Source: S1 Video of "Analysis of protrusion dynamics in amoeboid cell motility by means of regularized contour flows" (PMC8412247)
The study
The authors develop a computational method (AmoePy) that follows virtual markers along the outline of moving cells, and use it to measure local shape changes, mainly in the social amoeba Dictyostelium discoideum.

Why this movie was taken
It shows one of three example cells chosen to compare motility. Starved AX2 cells express Lifeact-mRFP, a marker of filamentous actin, imaged by confocal microscopy at 1 frame per second; playback is tenfold. Top left: current outline on the grey area covered by the whole track (axes in µm). Bottom left: zoom with fluorescence in yellow-green (intensity scale not given); red = area gain, blue = area loss; labelled dots mark contour positions θ. Right: scrolling kymographs (contour position against time in s) of local dispersion (stretching rate of markers; red positive, blue negative), local motion (µm/s; red positive, blue negative) and curvature (orange convex, green concave). The black vertical line is the current time. Virtual markers do not track membrane molecules.

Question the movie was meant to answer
How does the cell outline change over time, and where along it do expansions and contractions occur?

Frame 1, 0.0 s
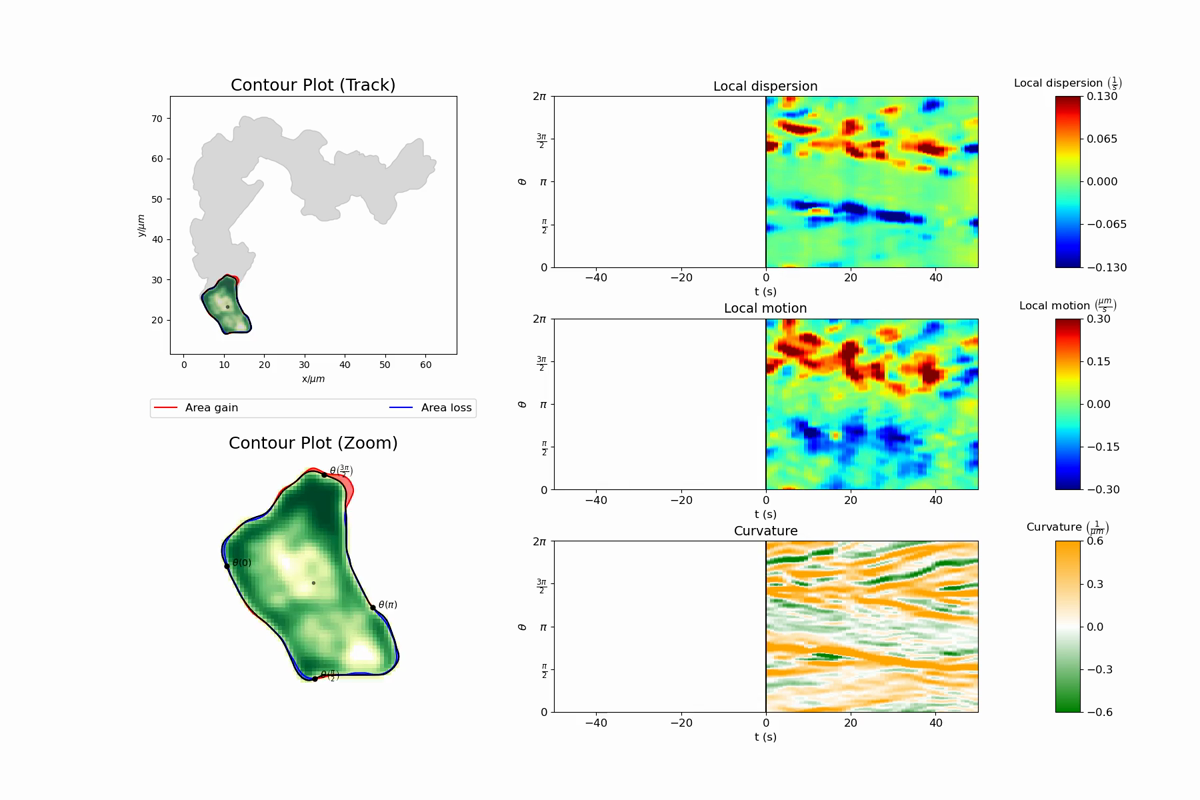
This starved Dictyostelium cell crawls by coupling actin assembly at its front to retraction of its rear. In such cells, Arp2/3-driven branching of actin filaments generally pushes pseudopods outward, while myosin II contracts the cortex at the back and sides, and weak, short-lived adhesion lets the body follow. Lifeact-mRFP reports only the filamentous actin; myosin and the upstream signals (Ras, PI3K) are unseen. The experiment asks where along the outline the cell expands and contracts, and how those sites shift over time.

The cell is already polarized: it is elongated, with a broad, actin-dense cap at the end near θ = 3π/2. I am reading the denser shading as more F-actin, since it also lines the cortex, while the pale interior probably holds the nucleus and vesicles. New area is being gained mainly on one shoulder of that cap, so a pseudopod is growing slightly off the long axis. Small losses are scattered along the tail and flanks, consistent with a rear that is withdrawing slowly. The kymographs already show the coming 50 s: outward motion and stretching stay in the front half, while retraction and compression cluster around π/2, so this polarity persists although individual protrusions come in bursts.

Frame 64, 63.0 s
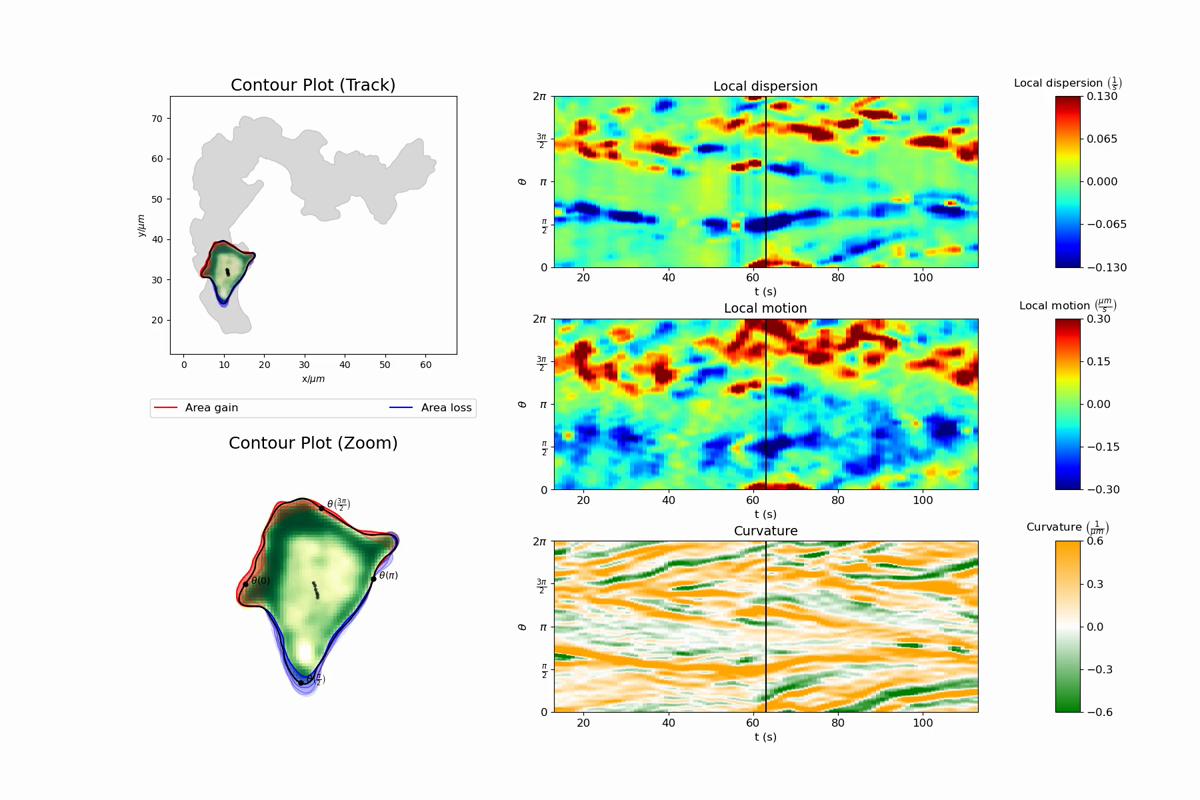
The cell is steering by splitting its front and letting the halves compete. It first advanced behind one broad, F-actin-rich cap. By about 32 s both shoulders of the cap were expanding while its middle slipped back. The shoulder on the θ = π side led at 42 s, but by 52 s it was retracting and the cell body had nearly stalled. The cell then restarted on both sides: from about 54 s the π flank pushed out again as a pointed, F-actin-containing corner, while a broad advance spread from 3π/2 toward θ = 0. From about 59 s a pseudopod pushed out at θ = 0, on the flank that was losing area at 42 s. The π corner stopped gaining about 62 s and is now being pulled in.

F-actin is dense along the new leading side, so actin assembly has probably shifted there; competition for Ras/PI3K signals or actin-building components could explain the switch, but neither is visible. The tail kept its place near θ = π/2 and has narrowed while retracting, fitting myosin-driven contraction. The new stretching at θ = 0 and compression at π/2 show that the front reoriented without a new rear forming.

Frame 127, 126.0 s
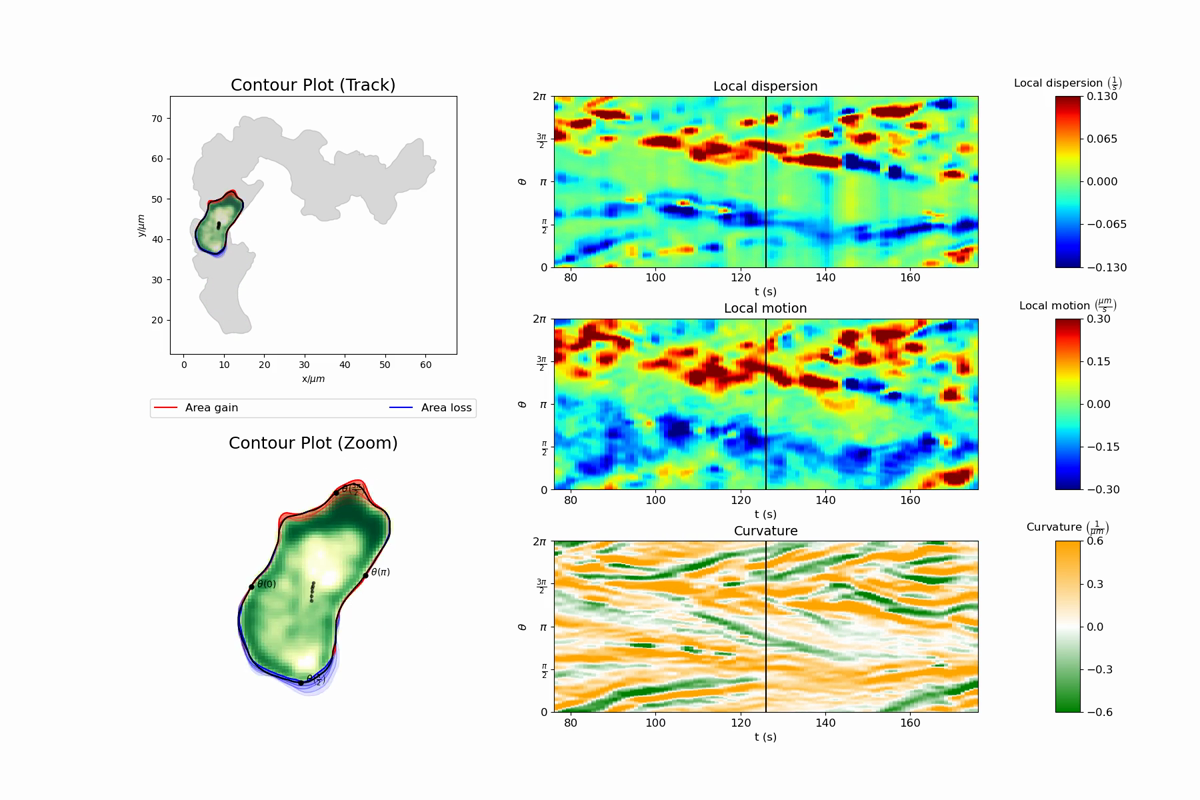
The cell abandons its latest turn and steers back by moving its front from one pseudopod to the next. At 74 s the pseudopod at θ = 0 shared the F-actin-rich edge with a second one near 3π/2. By 84 s the second was growing fast while the θ = 0 side was losing area. That winner then stalled, and by 105 s its outer shoulder was retracting as a new protrusion rose at 3π/2. This one swelled toward the θ = π side by 116 s and now carries the densest F-actin cap. Each new pseudopod arose beside existing F-actin, probably because local activation persists there while older edges become inhibited.

The body moved about 11 µm and slowed only briefly, near 95–100 s, so these switches steer the cell without halting it. The rear also shifted: the sharp tail was absorbed into a blunt back, and retraction and compression moved from π/2 toward π before returning. An inward notch opened there and refilled three times, near 95, 107 and 116 s, each time where a pale, F-actin-poor area touched the edge. Dim cytoplasm or a vacuole excluded from the outline explains this better than repeated cortical contraction.

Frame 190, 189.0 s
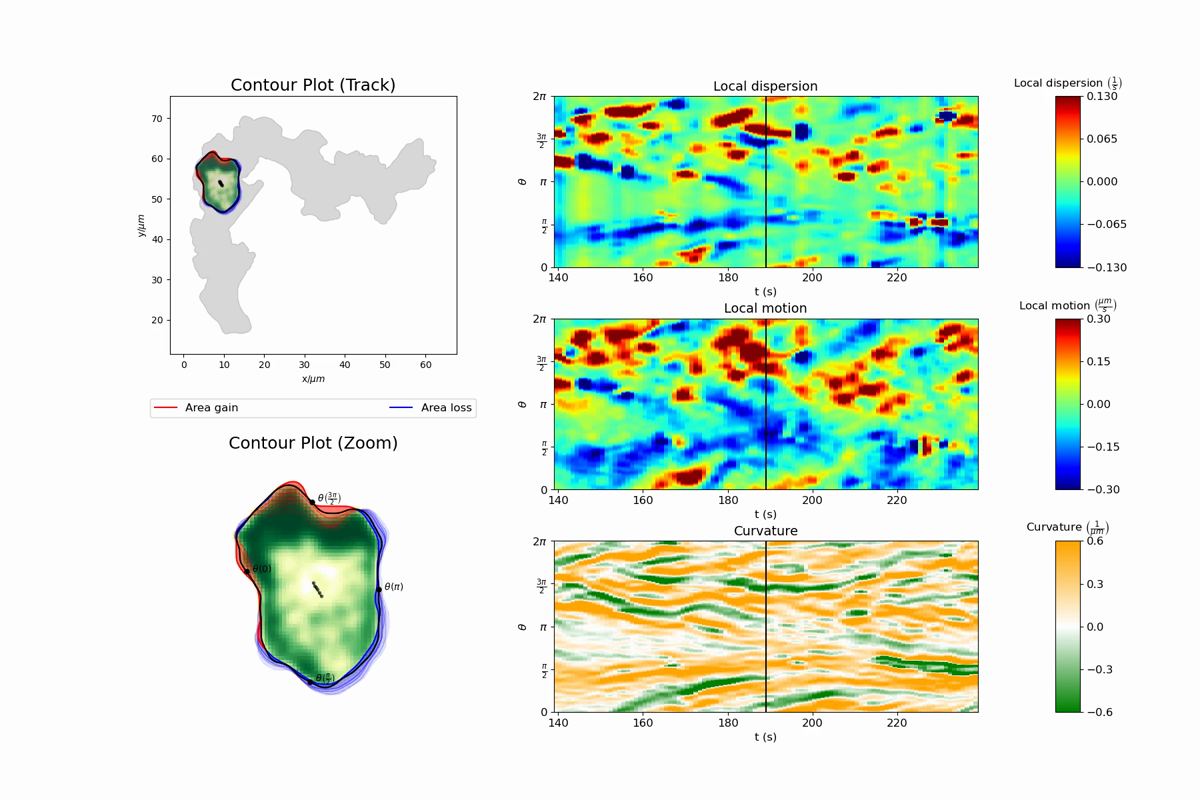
The cell abandons another pseudopod, briefly loses its single front, then rebuilds one. The cap's shoulder on the θ = π side kept growing to about 143 s as an ever thinner arm, but by 147 s its tip was pulling back, marked by strong compression. Meanwhile a broad, F-actin-rich protrusion rose between 3π/2 and θ = 0. Actin assembly probably collapsed in the losing arm, letting cortical tension draw it in.

The winner's tip near θ = 0 narrowed and was retracting by about 166 s, while its far flank pushed on past θ = 0, so protrusion is not confined to the front half. A short corner near π also grew about 167–172 s and the old front edge lost area. With competing corners, the body rounded up and almost stalled from about 165 to 178 s. The θ = 0 side then retracted, and F-actin now caps the 3π/2 end, filling the gap between two lobes as the rear and π flank withdraw.

A round, F-actin-poor area at the rear grew from about 1 to nearly 4 µm² between 125 and 170 s, then vanished within a few seconds by 182 s. It may be a contractile vacuole that filled and emptied, or one that left focus.

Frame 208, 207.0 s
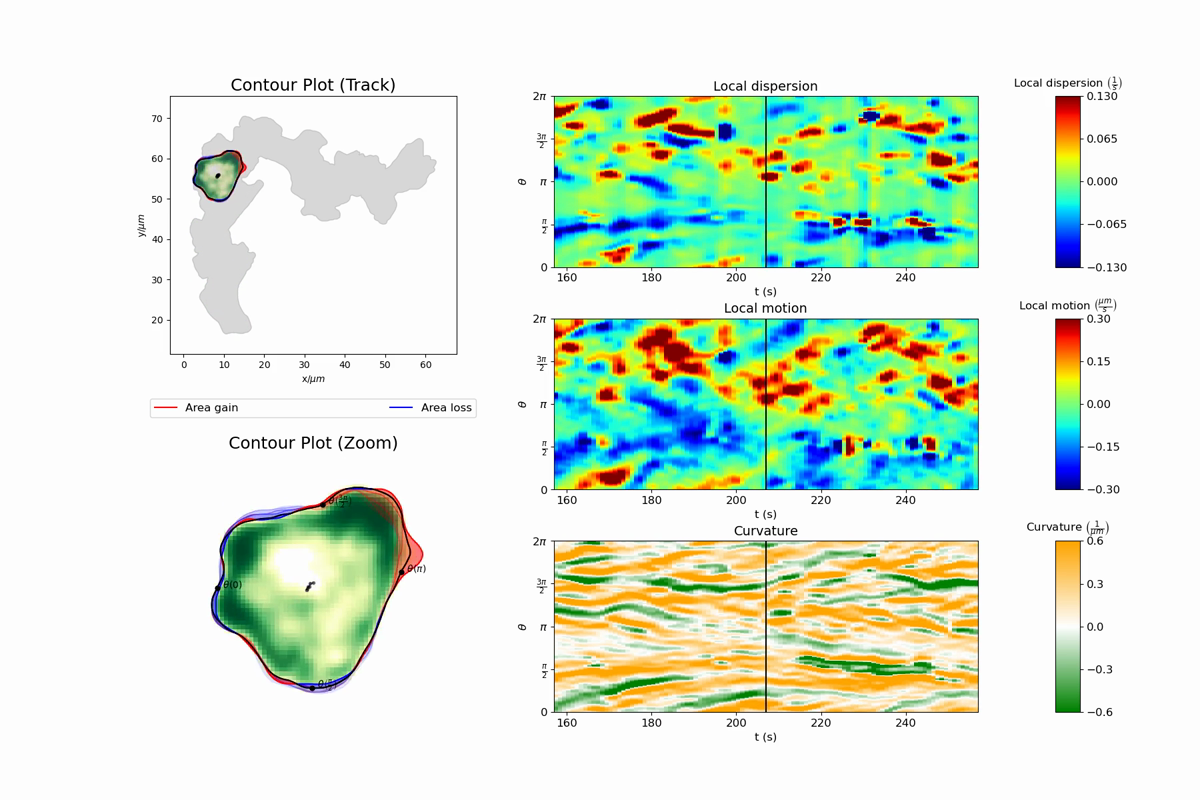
The cell turns toward θ = π by dropping the pseudopod that had just led and splitting its F-actin cap between two sites. The 3π/2 protrusion narrowed to a thin tip by 195 s and was gone by 198 s, with a brief spot of strong compression. Cortical tension probably pulled it in once actin assembly stopped, although so thin a tip could also have slipped out of focus.

The θ = 0 corner was already expanding by about 191 s, before that tip was lost; the shoulder between 3π/2 and π joined it from about 197 s. Dense F-actin lay at each, while the old tip's edge flattened. The θ = 0 corner stopped by about 204 s and is now slowly losing area, while the other shoulder carries the advance. F-actin remains dense at θ = 0, so dense F-actin does not guarantee outward motion; lingering filaments or a contracting cortex could explain it.

The rear retracted until about 201 s, then nearly stopped, leaving a broad, three-cornered cell that makes little headway while it reorients.

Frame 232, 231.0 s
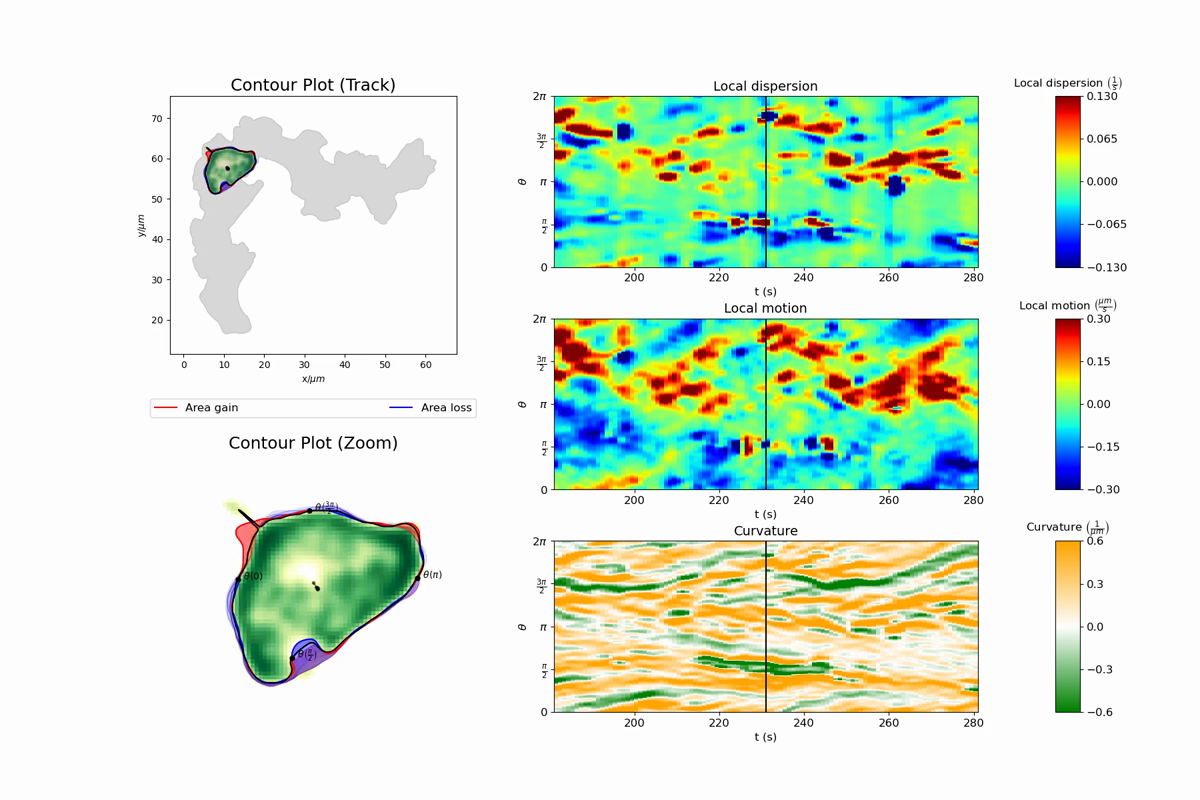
The cell makes headway again by pushing with two pseudopods at once, then stalls as both weaken and a third site appears. From 211 s the π shoulder and a lobe near 3π/2 grew together while the θ = 0 flank withdrew, carrying the body a few µm toward π. The 3π/2 lobe stopped by about 223 s and was losing area by 227 s. The π corner slowed soon after, although F-actin stayed dense there.

A separate patch of F-actin now lies beyond the corner between θ = 0 and 3π/2, joined to the cell only by a thin spike of outline. It is probably the tip of a new protrusion whose base lies outside the focal plane, so the spike need not be a filopod.

The rear notch near π/2 opened beside a pale, F-actin-poor area, filled by 227 s and reopened by 231 s. Such reversals suggest dim cytoplasm or a vacuole crossing the outline-detection threshold, more than repeated contraction and protrusion, so the extreme motion there needs caution.

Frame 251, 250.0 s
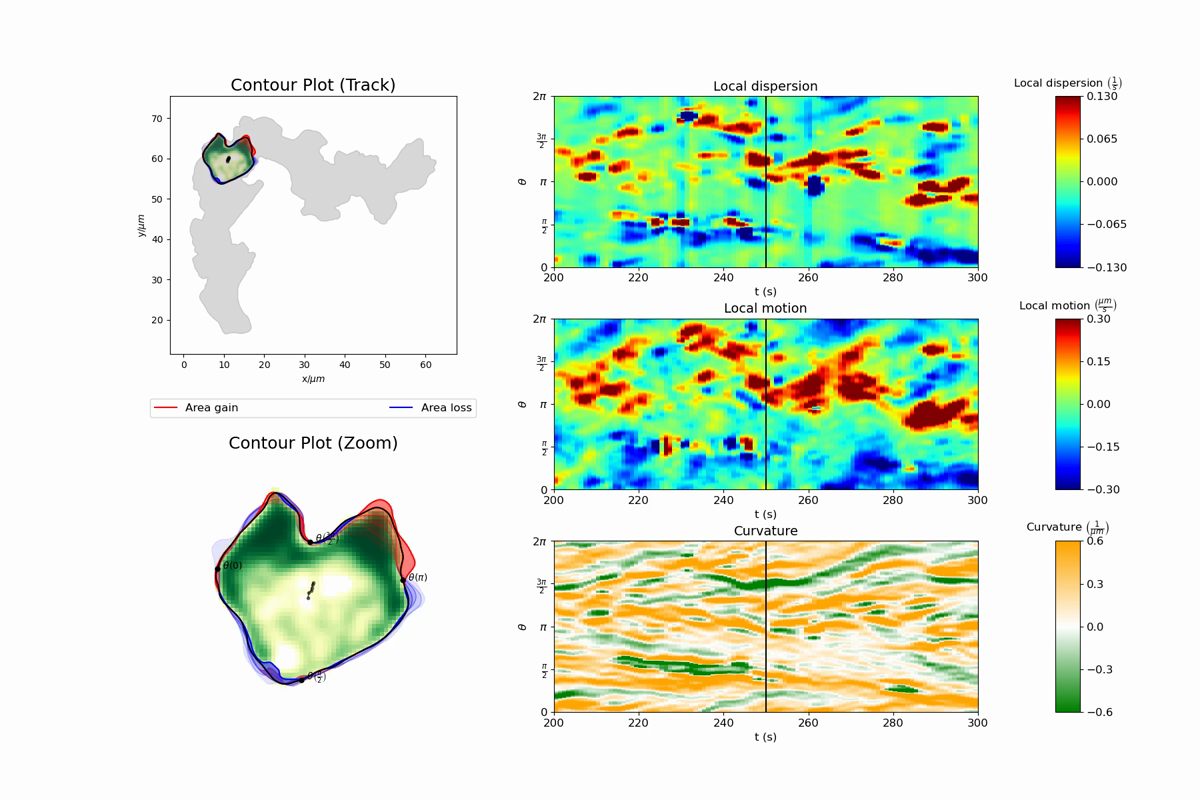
The cell restores a clear front-rear axis by building two rival pseudopods at the 3π/2 end. The corner beside the detached F-actin patch filled out within 3 s and became densely F-actin-rich, which supports reading that patch as the tip of a new protrusion. This pseudopod then grew from its inner shoulder while its θ = 0 side lost area from about 246 s, and it has now narrowed to a point.

A second lobe first rose between 3π/2 and π at about 235–241 s, with dense F-actin, then paused. It resumed about 246 s as the neighbouring π corner withdrew, and it now gains the most area. The edge between the lobes lagged, leaving a deep cleft at 3π/2, probably because actin assembly stayed low there. F-actin is now concentrated in both lobes and the rear is paler, so the body has moved about 2 µm toward 3π/2 as the tail retracts.

The rear notch cut inward again about 242–244 s where a pale, round area had touched the edge, then refilled by 247 s, which strengthens the suspicion of a vacuole misleading the outline.

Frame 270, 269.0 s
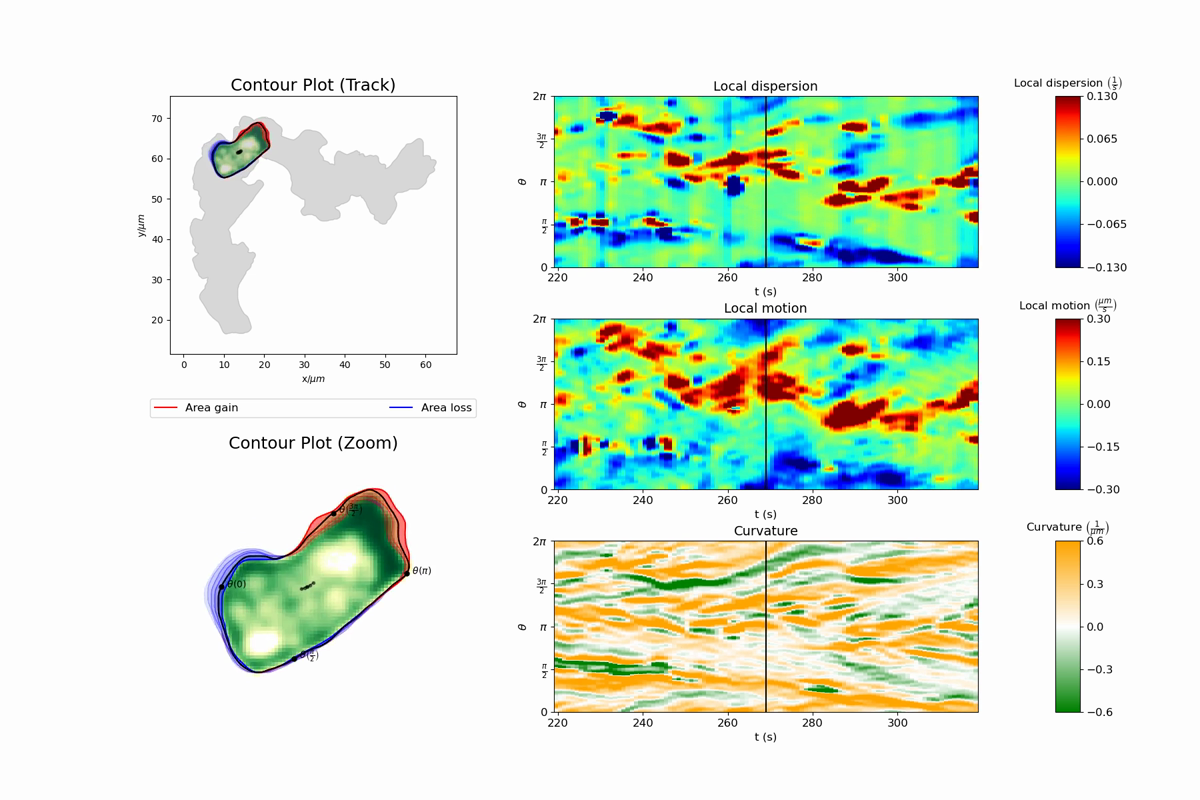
The cell ends the contest between its two pseudopods: the lobe on the θ = π side becomes the sole front, and the other is absorbed into a new rear. Both lobes lost their tips by 253 s, but the π-side lobe kept gaining area and grew into a long arm from about 260 s. Its tip paused near 266 s while its sides widened, and it now advances along most of the edge between 3π/2 and π. F-actin is concentrated there, with sustained stretching of the outline. In the losing lobe F-actin faded as the lobe rounded and withdrew, so actin assembly there has probably stopped, and retraction is now strongest near θ = 0. The body has moved roughly 4 µm and elongated along this new axis.

A thin spike reached a faint patch near θ = π at 261 s and was gone from the outline about 1 s later. Unlike the patch at 231 s, it never filled out, so the strong compression near 262 s may reflect outline detection more than pseudopod retraction.

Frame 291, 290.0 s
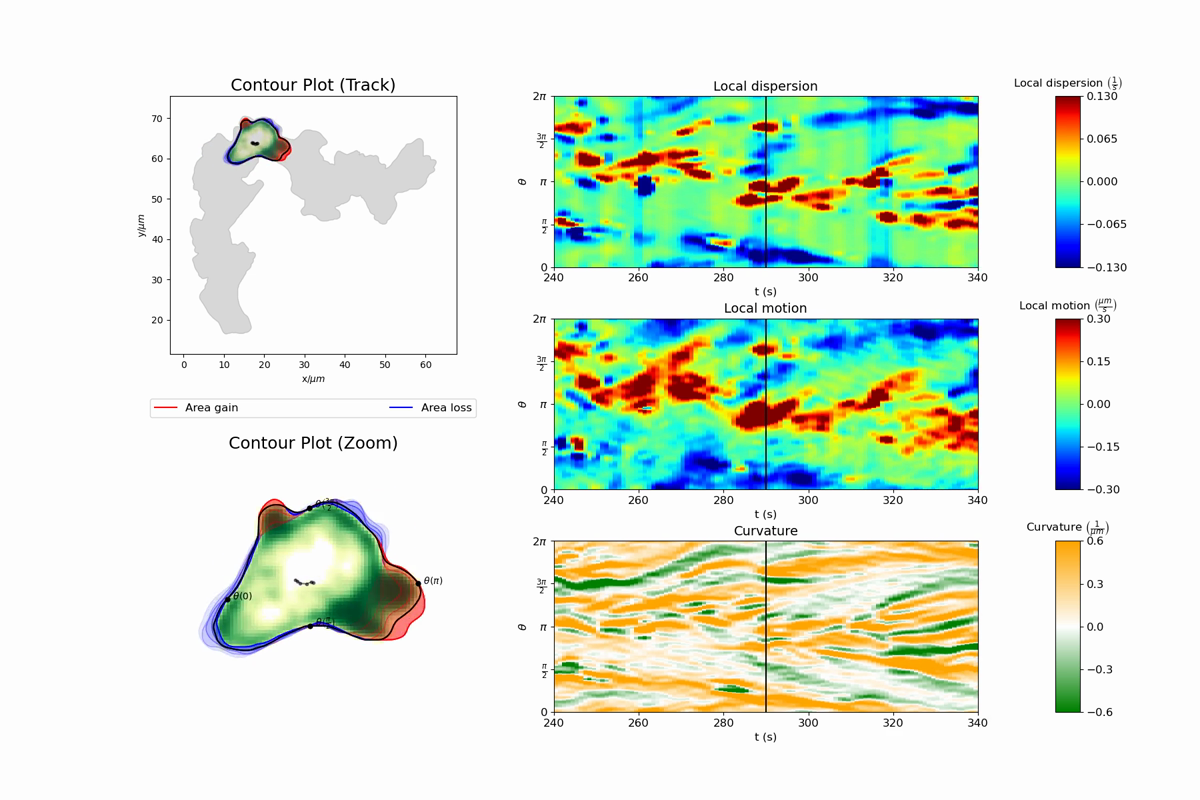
The cell turns sharply by replacing its front with a pseudopod from the neighbouring flank. The old front first broadened between 3π/2 and π, then slowed from about 276 s although F-actin stayed dense there. By 283 s the F-actin cap reached around the π corner, and the flank beyond it began to bulge. That bulge became a large F-actin-rich lobe between π and π/2 by 290 s, while the former front lost both F-actin and area. This new front therefore started beside existing F-actin; activation probably spreads sideways as the older edge becomes inhibited.

A smaller lobe breaks that rule. It appeared about 288 s between 3π/2 and θ = 0, on an edge with less F-actin than most of the cortex and away from the old cap, and filled with F-actin only as it grew. A shoulder near there had expanded around 276 s and then retracted, so a recently used site can be reused. The rear keeps withdrawing between θ = 0 and π/2.

The pale rear area met the edge around 278–280 s, where the outline cut inward, and was gone by 286 s. A contractile vacuole emptying fits, but the outline may simply have excluded dim cytoplasm.

